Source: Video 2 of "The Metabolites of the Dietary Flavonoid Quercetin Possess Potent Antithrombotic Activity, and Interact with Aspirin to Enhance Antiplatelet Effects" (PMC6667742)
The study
The authors test what the flavonoid quercetin, two of its methylated metabolites and the related glucoside isoquercetin do to platelets, mostly in human platelets and blood, and use a laser injury model of thrombosis in living mice.

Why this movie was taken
It is the example from a drug-treated mouse; a companion movie (Video 1) shows a vehicle-treated mouse. A C57BL/6 mouse was given isoquercetin (200 mg/kg) by oral gavage twice a day for 48 hours, with a last dose on the morning of the experiment. Under anaesthesia, the cremaster muscle was laid over a glass slide, an arteriole wall was injured with an ablation laser, and the vessel was filmed by intravital microscopy before and after injury. Platelets were labelled with DyLight 649 anti-GPIbα antibody; the red overlay is presumably this label (the paper does not state the display colour), and the grey image appears to be transmitted light. Single panel. Scale bar 10 µm. No clock is printed and the frame interval is not given.

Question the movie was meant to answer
Where and when does platelet signal appear in the injured arteriole of a treated mouse, and how do its size, brightness and shape behave over time?

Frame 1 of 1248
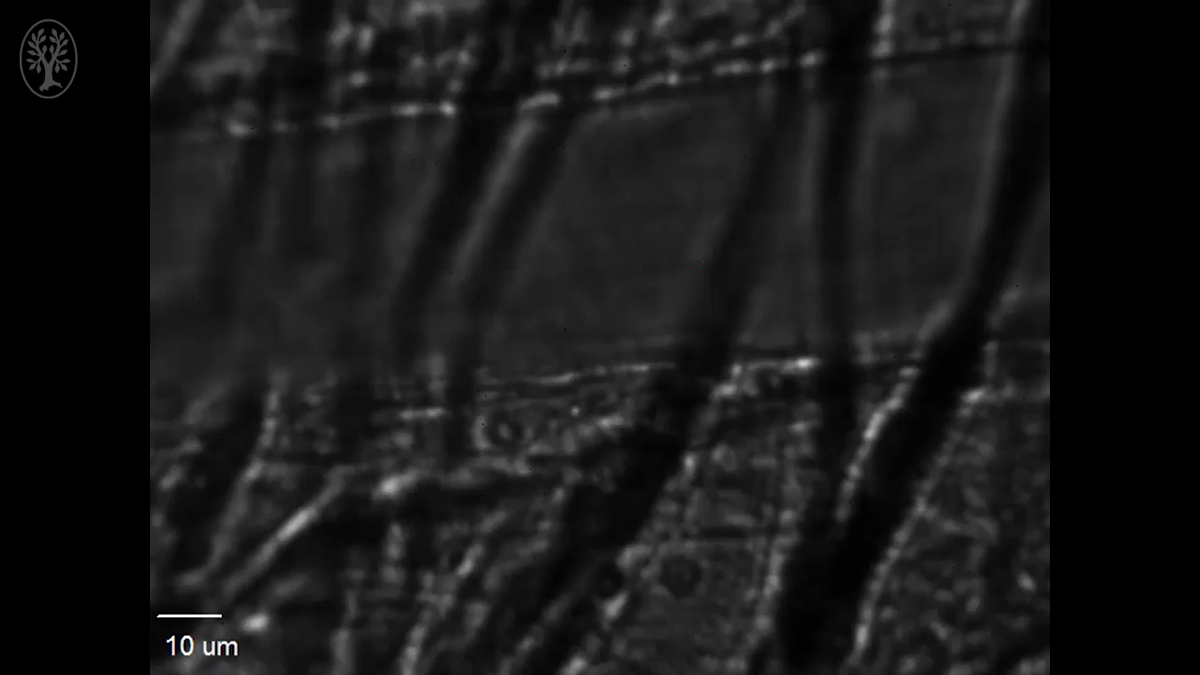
The vessel is an arteriole in the cremaster muscle of a living, isoquercetin-treated mouse, and at this moment its platelets are not accumulating anywhere. Its two walls run across the field as fine, bright-edged lines about 40 µm apart. Blood fills the smooth grey lumen between them, where individual cells cannot be made out, probably because fast flow blurs them. The dark oblique bands crossing the vessel are probably overlying muscle or connective tissue strands.

In a healthy arteriole, endothelium keeps platelets quiet with nitric oxide and prostacyclin and hides collagen from the blood. In other work, laser injury breaks this barrier: GPIbα helps platelets tether to von Willebrand factor, while thrombin, collagen receptors, ADP and thromboxane drive activation, and integrin αIIbβ3 joins platelets through fibrinogen. The experiment asks how a thrombus builds and lasts when the animal has received isoquercetin, a quercetin glucoside largely converted during absorption to quercetin and its metabolites.

The anti-GPIbα antibody marks platelets whether resting or activated, so its signal reports platelet number in one place. No patch of it lies on either wall, and both walls look continuous, which fits an uninjured baseline. Passing single platelets could still go undetected.

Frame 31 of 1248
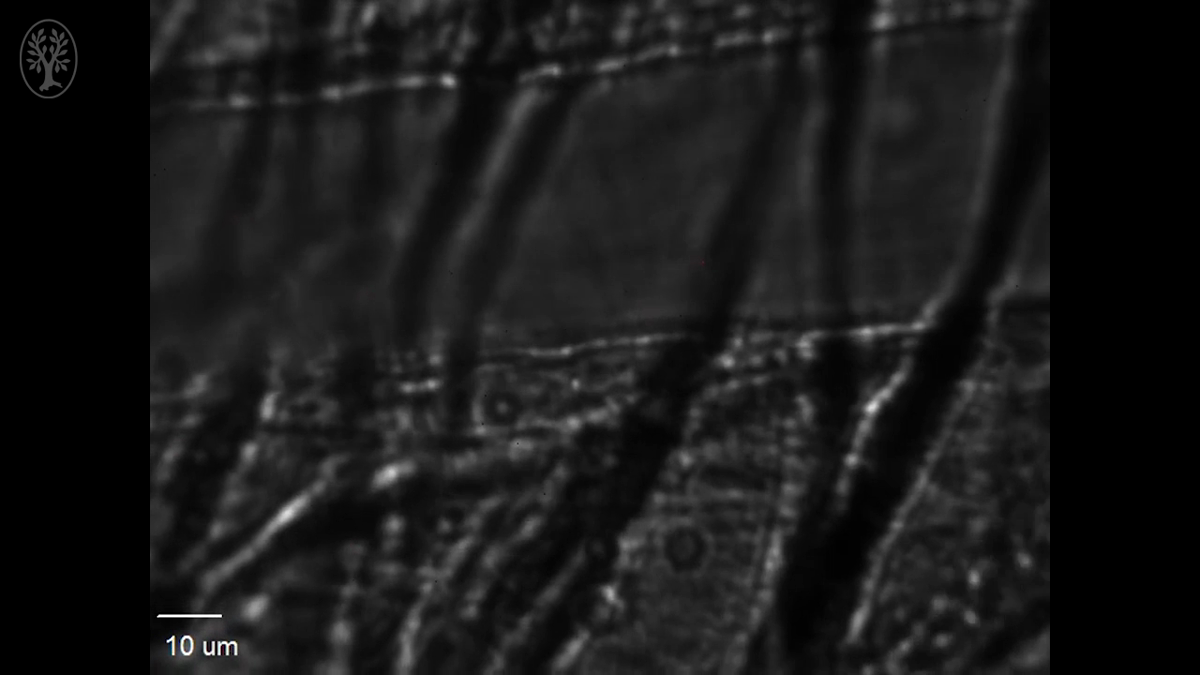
The arteriole still shows no sign of injury, and its platelets are not collecting on either wall. No patch of anti-GPIbα signal has appeared, and both wall lines remain continuous, with no gap or bulge to suggest that the laser has broken the endothelium.

The whole muscle preparation moves about 4 µm and its focus changes slightly, probably through muscle movement or adjustment of the stage and focus. Both walls travel together and stay about 40 µm apart, so the smooth muscle around the vessel has neither constricted nor relaxed measurably. The crisper wall edges therefore reflect focus rather than a change in the endothelium.

The lumen stays smooth, with no stationary mass blocking it, which fits continuing flow, although flow cannot be measured here. This quiet state cannot yet reveal any isoquercetin effect, because resting platelets beside intact endothelium would not be expected to accumulate in an untreated mouse either.

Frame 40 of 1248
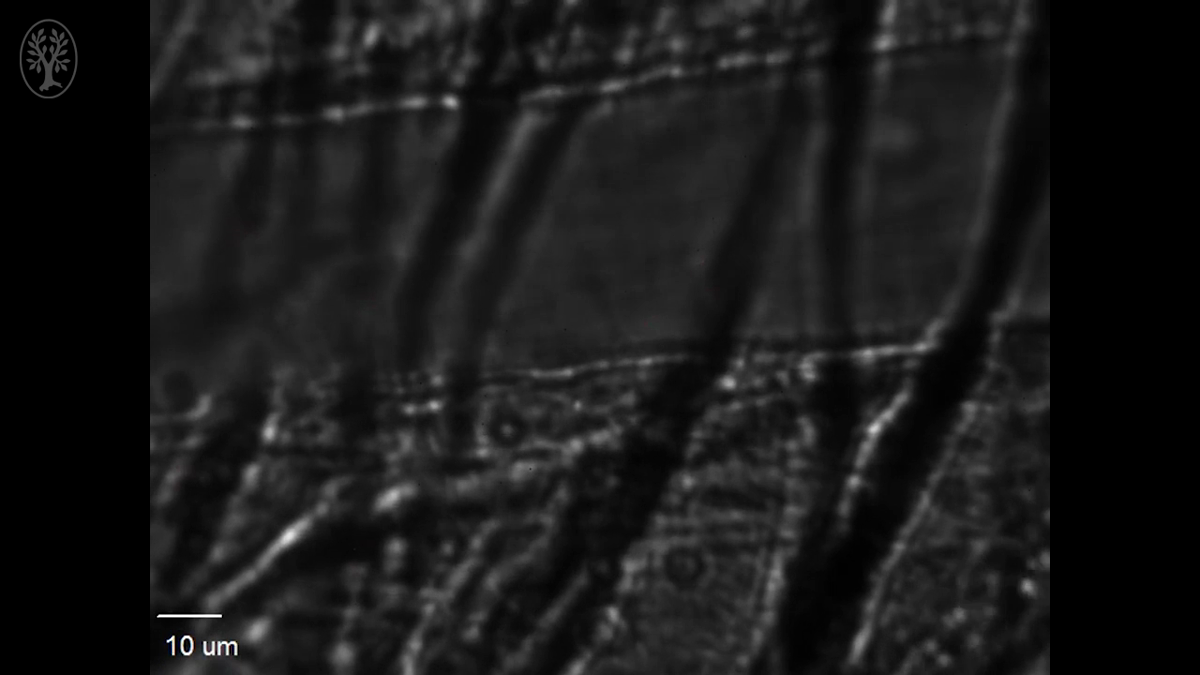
The arteriole remains in its uninjured state, with platelets still passing or resting in the blood rather than collecting on the endothelium. No lasting patch of anti-GPIbα signal appears along either wall or in the lumen, and neither wall shows a new gap, bulge or debris that would mark a laser hit.

The vessel and the surrounding muscle shift together by about 3.5 µm, in small steps in one direction. Because the strands, nearby cells and both walls all keep their spacing, this is movement of the whole preparation, probably stage positioning or slow settling of the muscle. A constriction would instead bring the walls together, and the smooth muscle has not measurably changed the vessel's width.

The endothelial barrier therefore probably still keeps collagen and other platelet triggers away from the blood. This extends the baseline but says nothing yet about isoquercetin, whose effect can only be judged once platelets are challenged.

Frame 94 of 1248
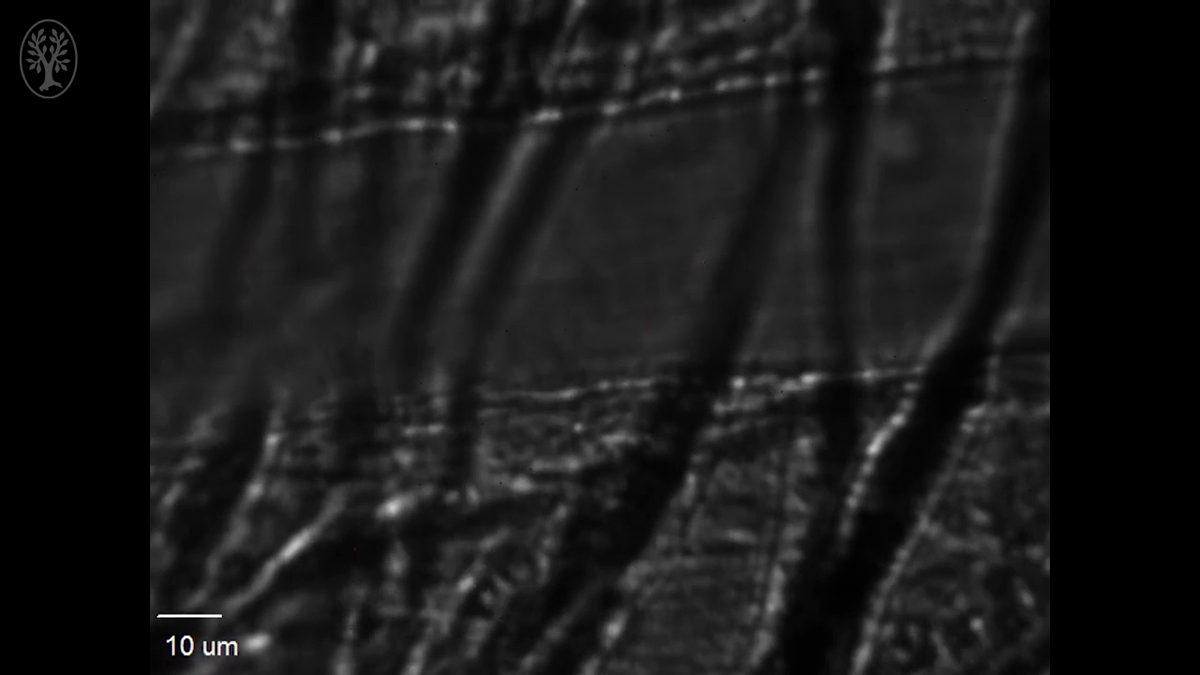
The arteriole is still uninjured and its platelets are not accumulating. Neither wall nor the lumen holds a lasting patch of anti-GPIbα signal, and neither wall shows a new gap or bulge, so the endothelium probably still shields the blood from collagen and other triggers.

The vessel and muscle drift together by about another 3.5 µm, in the same direction as before. The walls stay about 40 µm apart, so the smooth muscle has not measurably changed its tone.

Outside the vessel, two round, dark-centred bodies beyond the lower wall vanish together between frames 70 and 73, as the picture briefly softens, and a ring-edged one appears elsewhere in the tissue by 82. The fibres around them keep their places. Such an abrupt loss fits cells floating in the fluid over the muscle and being swept off, or a short gap in the recording, better than slow crawling through tissue. They could be blood cells, but nothing here identifies them. They carry no clear GPIbα signal and do not gather on the arteriole, so they are not evidence of a thrombus or of an isoquercetin effect.

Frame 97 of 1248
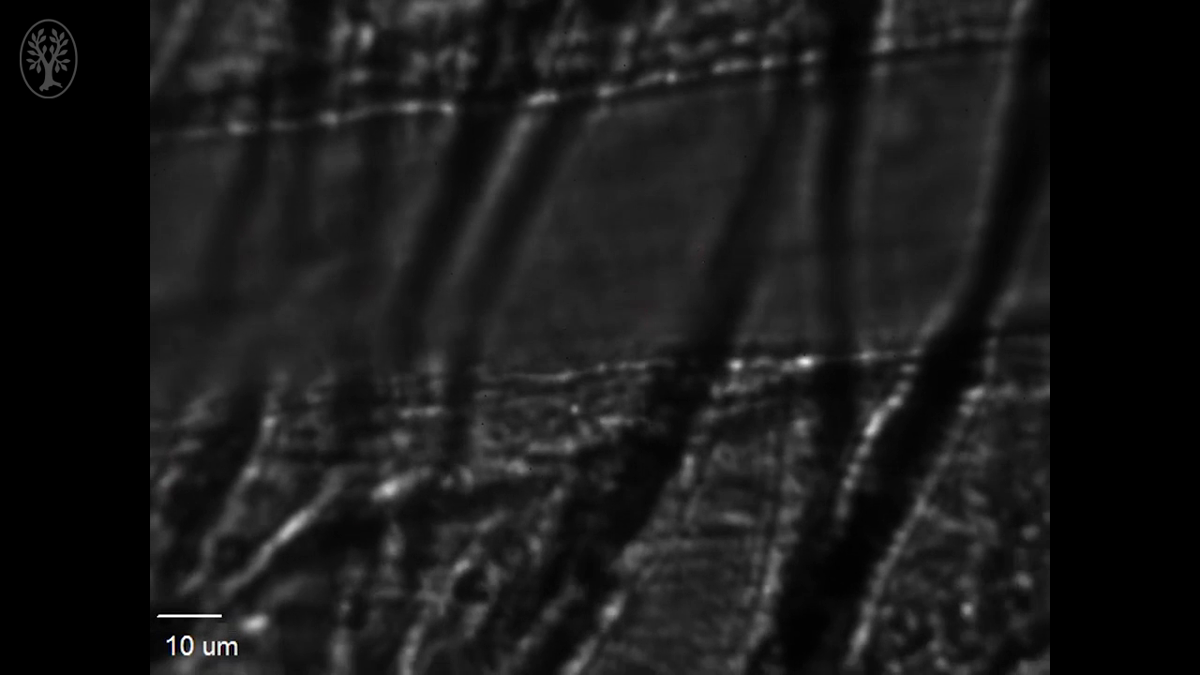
The arteriole is still uninjured and its platelets are not collecting: no lasting patch of anti-GPIbα signal lies on either wall or in the lumen, and the endothelial lining shows no new break or bulge.

The vessel and surrounding muscle instead move together by almost 3 µm within three frames, much faster than the drift over the previous interval. Both walls move equally and stay about 40 µm apart, so arteriolar smooth muscle has not measurably constricted or relaxed. A muscle twitch, a breathing movement or a stage adjustment could each cause this shift.

In the tissue outside the lower wall, one of the rounded bodies now has a darker centre. This may be a loose cell turning or changing focus, but its identity remains unknown, and it carries no clear GPIbα signal. The platelets have not yet visibly been challenged, so isoquercetin's effect cannot be judged.

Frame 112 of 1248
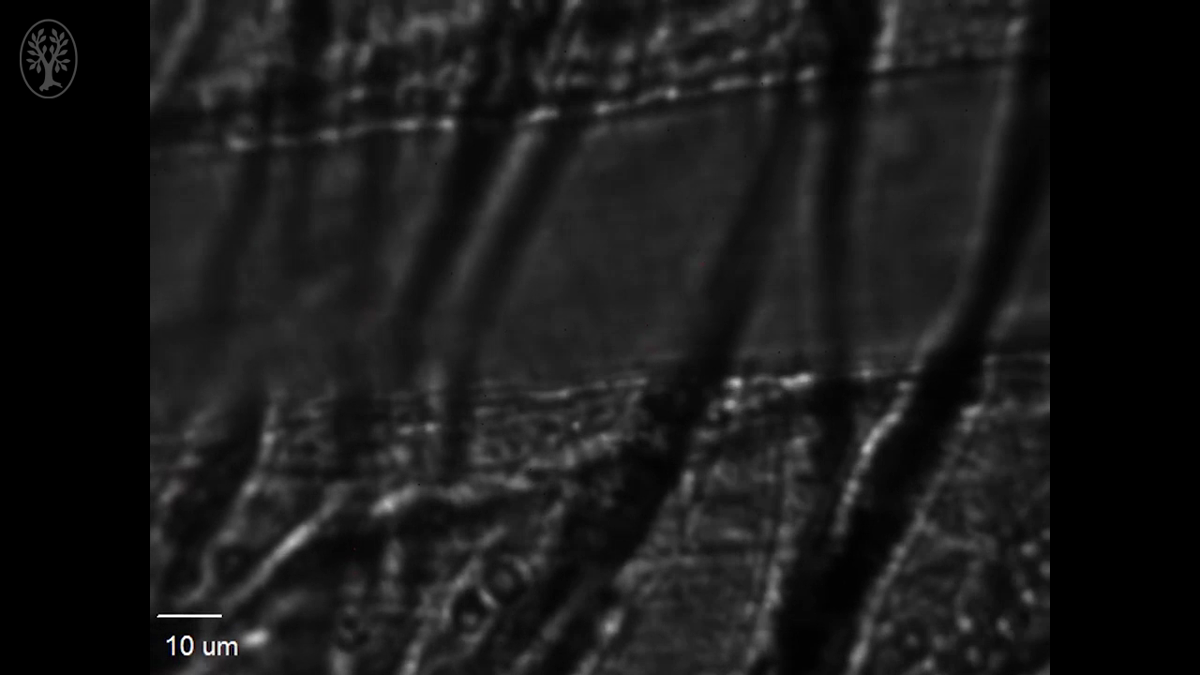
The arteriole still shows no platelet response: no lasting patch of anti-GPIbα signal forms on the endothelium or in the lumen, and neither wall breaks or bulges. This remains baseline, before any test of the isoquercetin-treated platelets.

The muscle carries the vessel about 1.5 µm one way, then nearly 4 µm back over the last few frames. This reversal makes one-way settling a poorer explanation for this movement and better fits breathing or muscle twitching, although stage adjustment remains possible. The walls keep their spacing, so arteriolar tone has not measurably changed.

In the tissue beyond the lower wall, a second ring-edged body about 6 µm across sharpens beside the dark-centred one, while small rounded bodies along a nearby bright band disappear. Their size suits mouse red cells, perhaps in a slow capillary or loose in the tissue, but focus changes could also reveal or hide them. Without clear GPIbα signal, they give no evidence of platelet accumulation.

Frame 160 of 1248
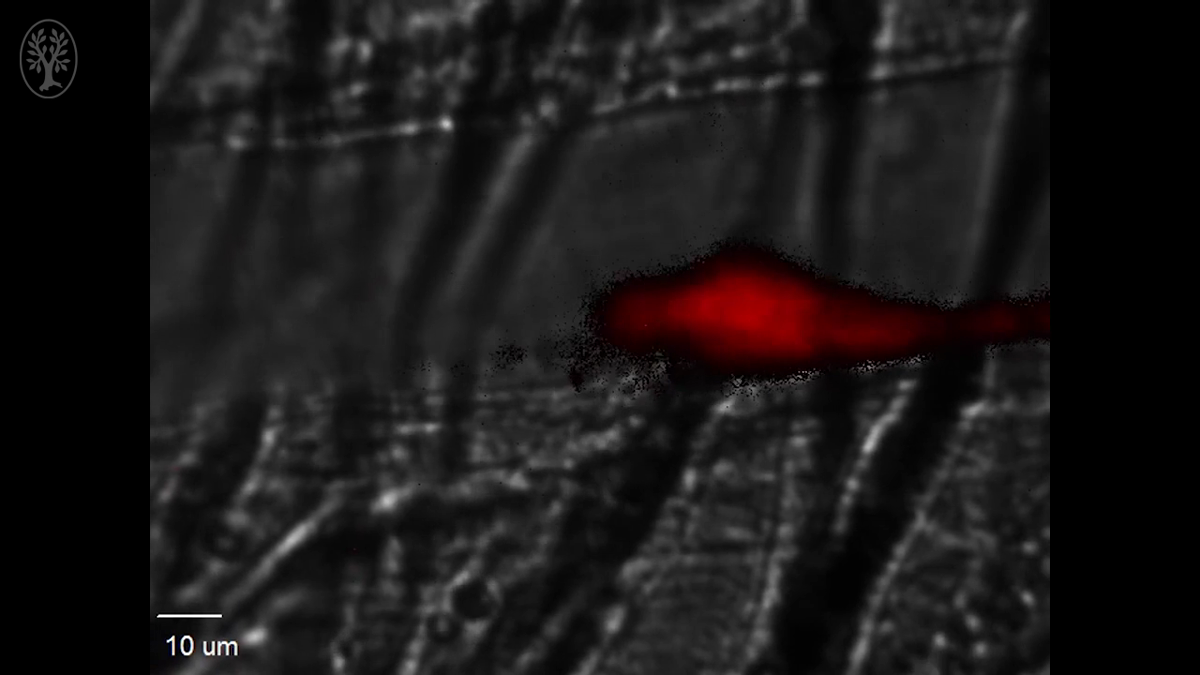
The treated mouse's platelets are now building a thrombus on the lower arteriole wall, so the laser has very probably breached or activated the endothelium there. Anti-GPIbα signal is absent at frame 128, barely detectable inside the wall by 136, a dim patch by 144, then widens and brightens through 160. A small early spur reaching into the wall may mark the injury.

Platelets probably tether to von Willebrand factor through GPIbα, then recruit others by thrombin, ADP and αIIbβ3–fibrinogen bridges. The mass now reaches about halfway across the lumen, although out-of-focus fluorescence may enlarge it. Its brightest, thickest region suggests the most platelets, but not how activated they are.

A thin tail continues along the wall beyond the field, probably loosely held platelets drawn downstream; an overlying strand dims part of it. Isoquercetin has not prevented rapid accumulation, but any reduction requires comparison with vehicle-treated mice.

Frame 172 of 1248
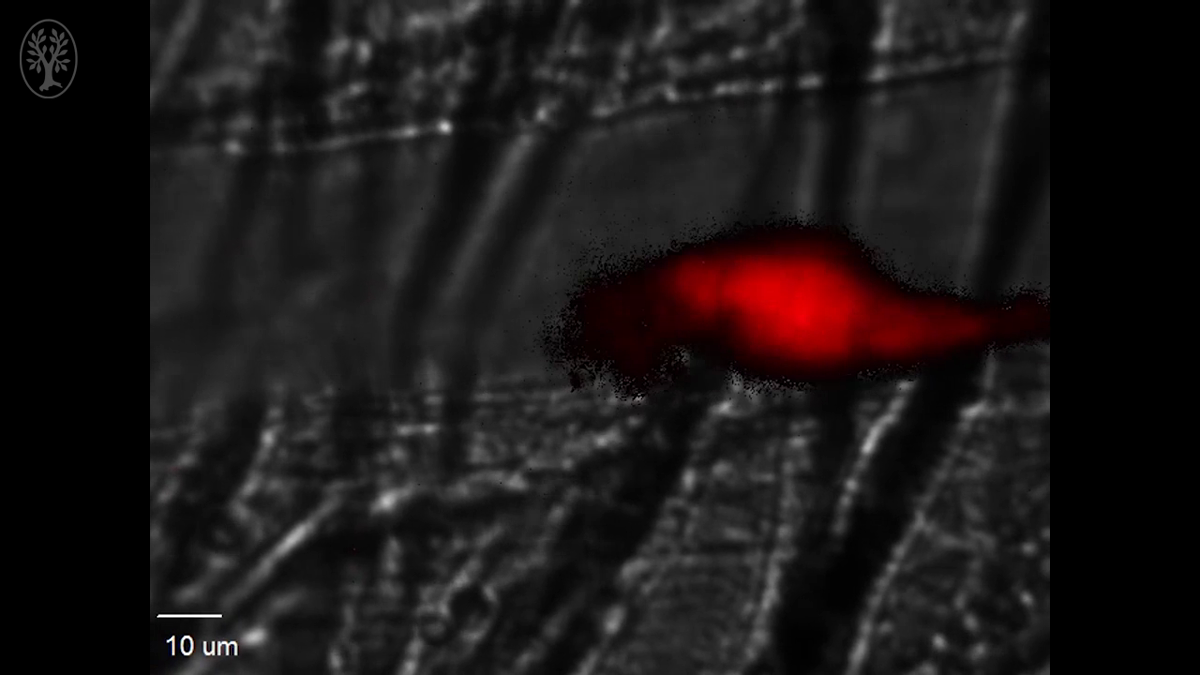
The treated mouse's thrombus is still gaining platelets while its bulk shifts downstream, taking the tail's direction as that of flow. The anti-GPIbα signal brightens, and its densest region moves roughly 8–9 µm toward the tail while the walls stay still, so the muscle's motion cannot explain it. The crest rises about 3 µm further into the lumen.

The upstream end dims, although a faint zone now spreads a little farther upstream and down to the wall near the early spur. A fine dark cleft within the mass also travels downstream, which favours platelets sliding together over uneven attachment alone. Blood drag is probably pulling a loosely bound mass while some platelets stay, or newly tether, near the injury. In other laser-injury work, a loosely packed outer shell deforms this way around a more activated core, but GPIbα cannot distinguish the two.

The tail brightens near the mass, probably as platelets move into it. None of this yet separates an isoquercetin effect from ordinary early remodelling.

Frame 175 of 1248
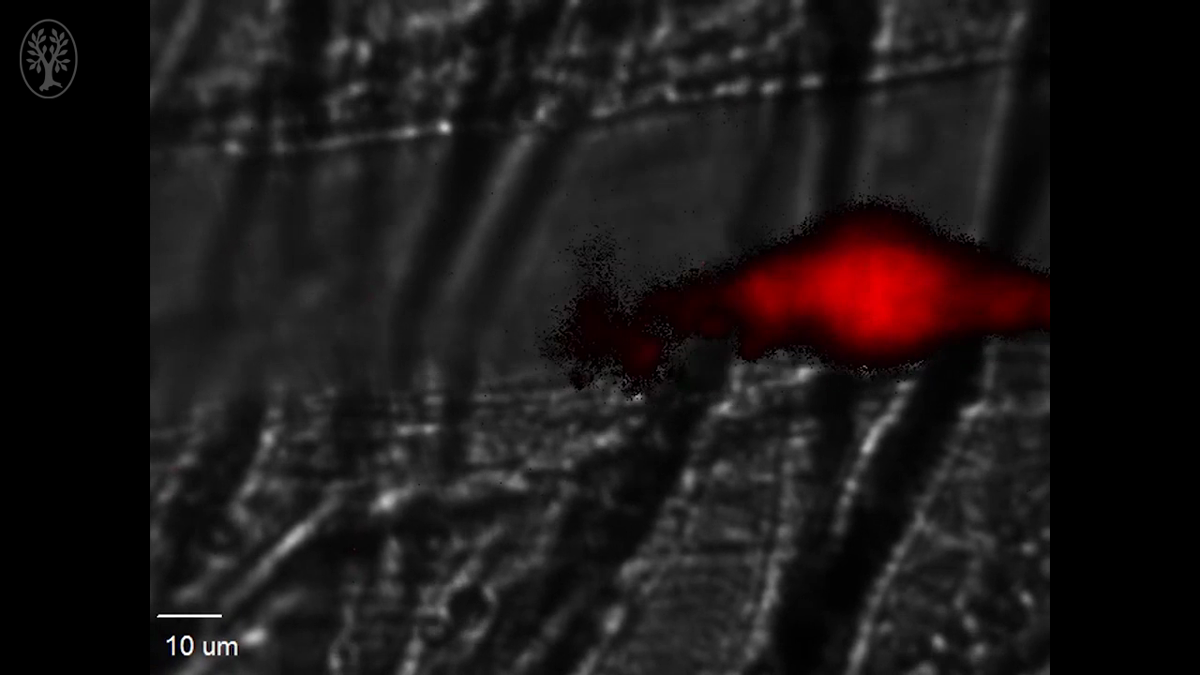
Blood flow is now pulling most of the young thrombus away from its attachment near the injury. Its densest GPIbα region slides about 12 µm downstream in three frames, farther than in the previous twelve, while the walls stay still. The crest reaches only about 1 µm further into the lumen, so the motion is almost entirely along the flow, and the tail thickens and brightens as platelets move into it and probably beyond the field.

Upstream, the mass thins to a dim neck and its underside clears part of the wall, so the platelets are being stretched apart there. A small cluster, now more distinct, stays beside the early spur, probably held by firmer adhesion to the injured wall. The faint haze around it may be newly arriving platelets or out-of-focus signal.

Drag probably exceeds the strength of young αIIbβ3–fibrinogen bonds, and the mass may be about to embolise, though the dim neck still joins it to the cluster. Isoquercetin could weaken these bonds, but emboli also form in untreated mice.

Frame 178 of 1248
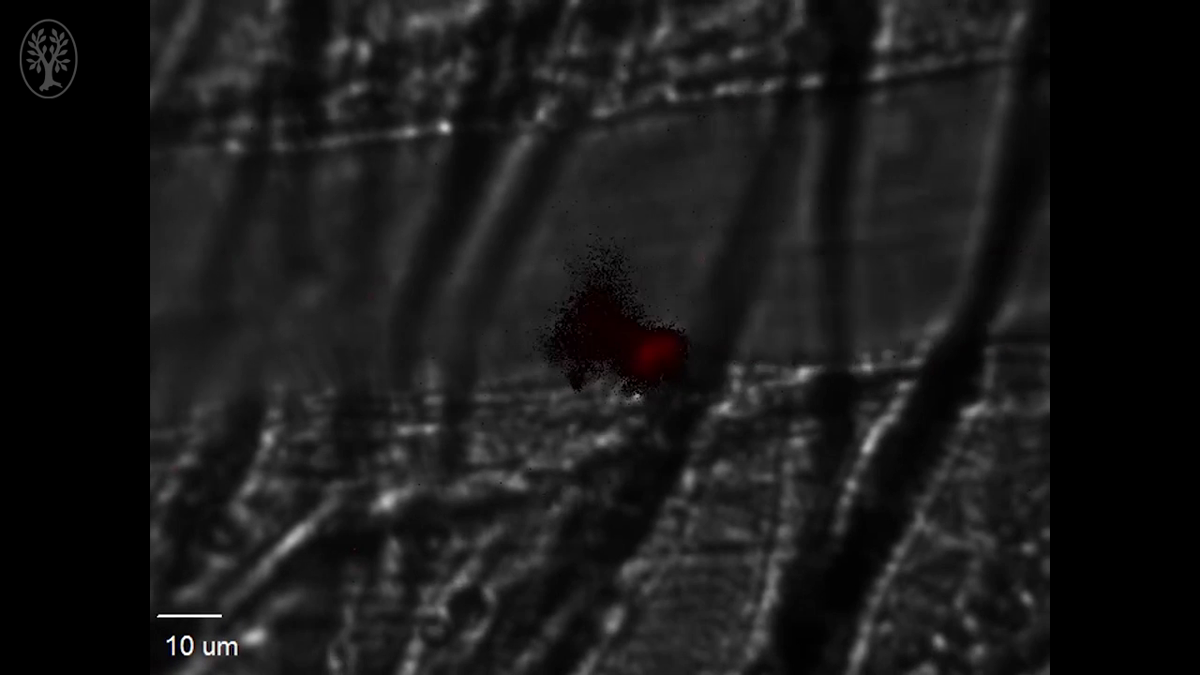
The thrombus has embolised: its bulk and tail are gone from the field by frame 177, within two frames of the stretched state, and only about 4% of the anti-GPIbα signal remains in view. The mass's upstream part had to travel roughly 50 µm to leave, far faster than its earlier slide, as expected once the tether fails and flow carries the platelets freely. Focus cannot explain the loss, because the walls stay sharp and the upstream cluster remains. Whether the mass left whole or in pieces is not resolved.

The break came near the dim neck, so platelet-to-platelet bonds there probably failed before adhesion at the injury did. A remnant about 7 µm across stays beside the lower wall. Its brightest point does not move and is about half as bright again, while its downstream edge extends slightly, and faint GPIbα haze lies upstream. These platelets could seed regrowth.

The wall under the lost mass is bare of signal and looks continuous, so the mass was probably anchored mainly upstream. Weak cohesion fits an isoquercetin effect, but one embolus cannot show it.

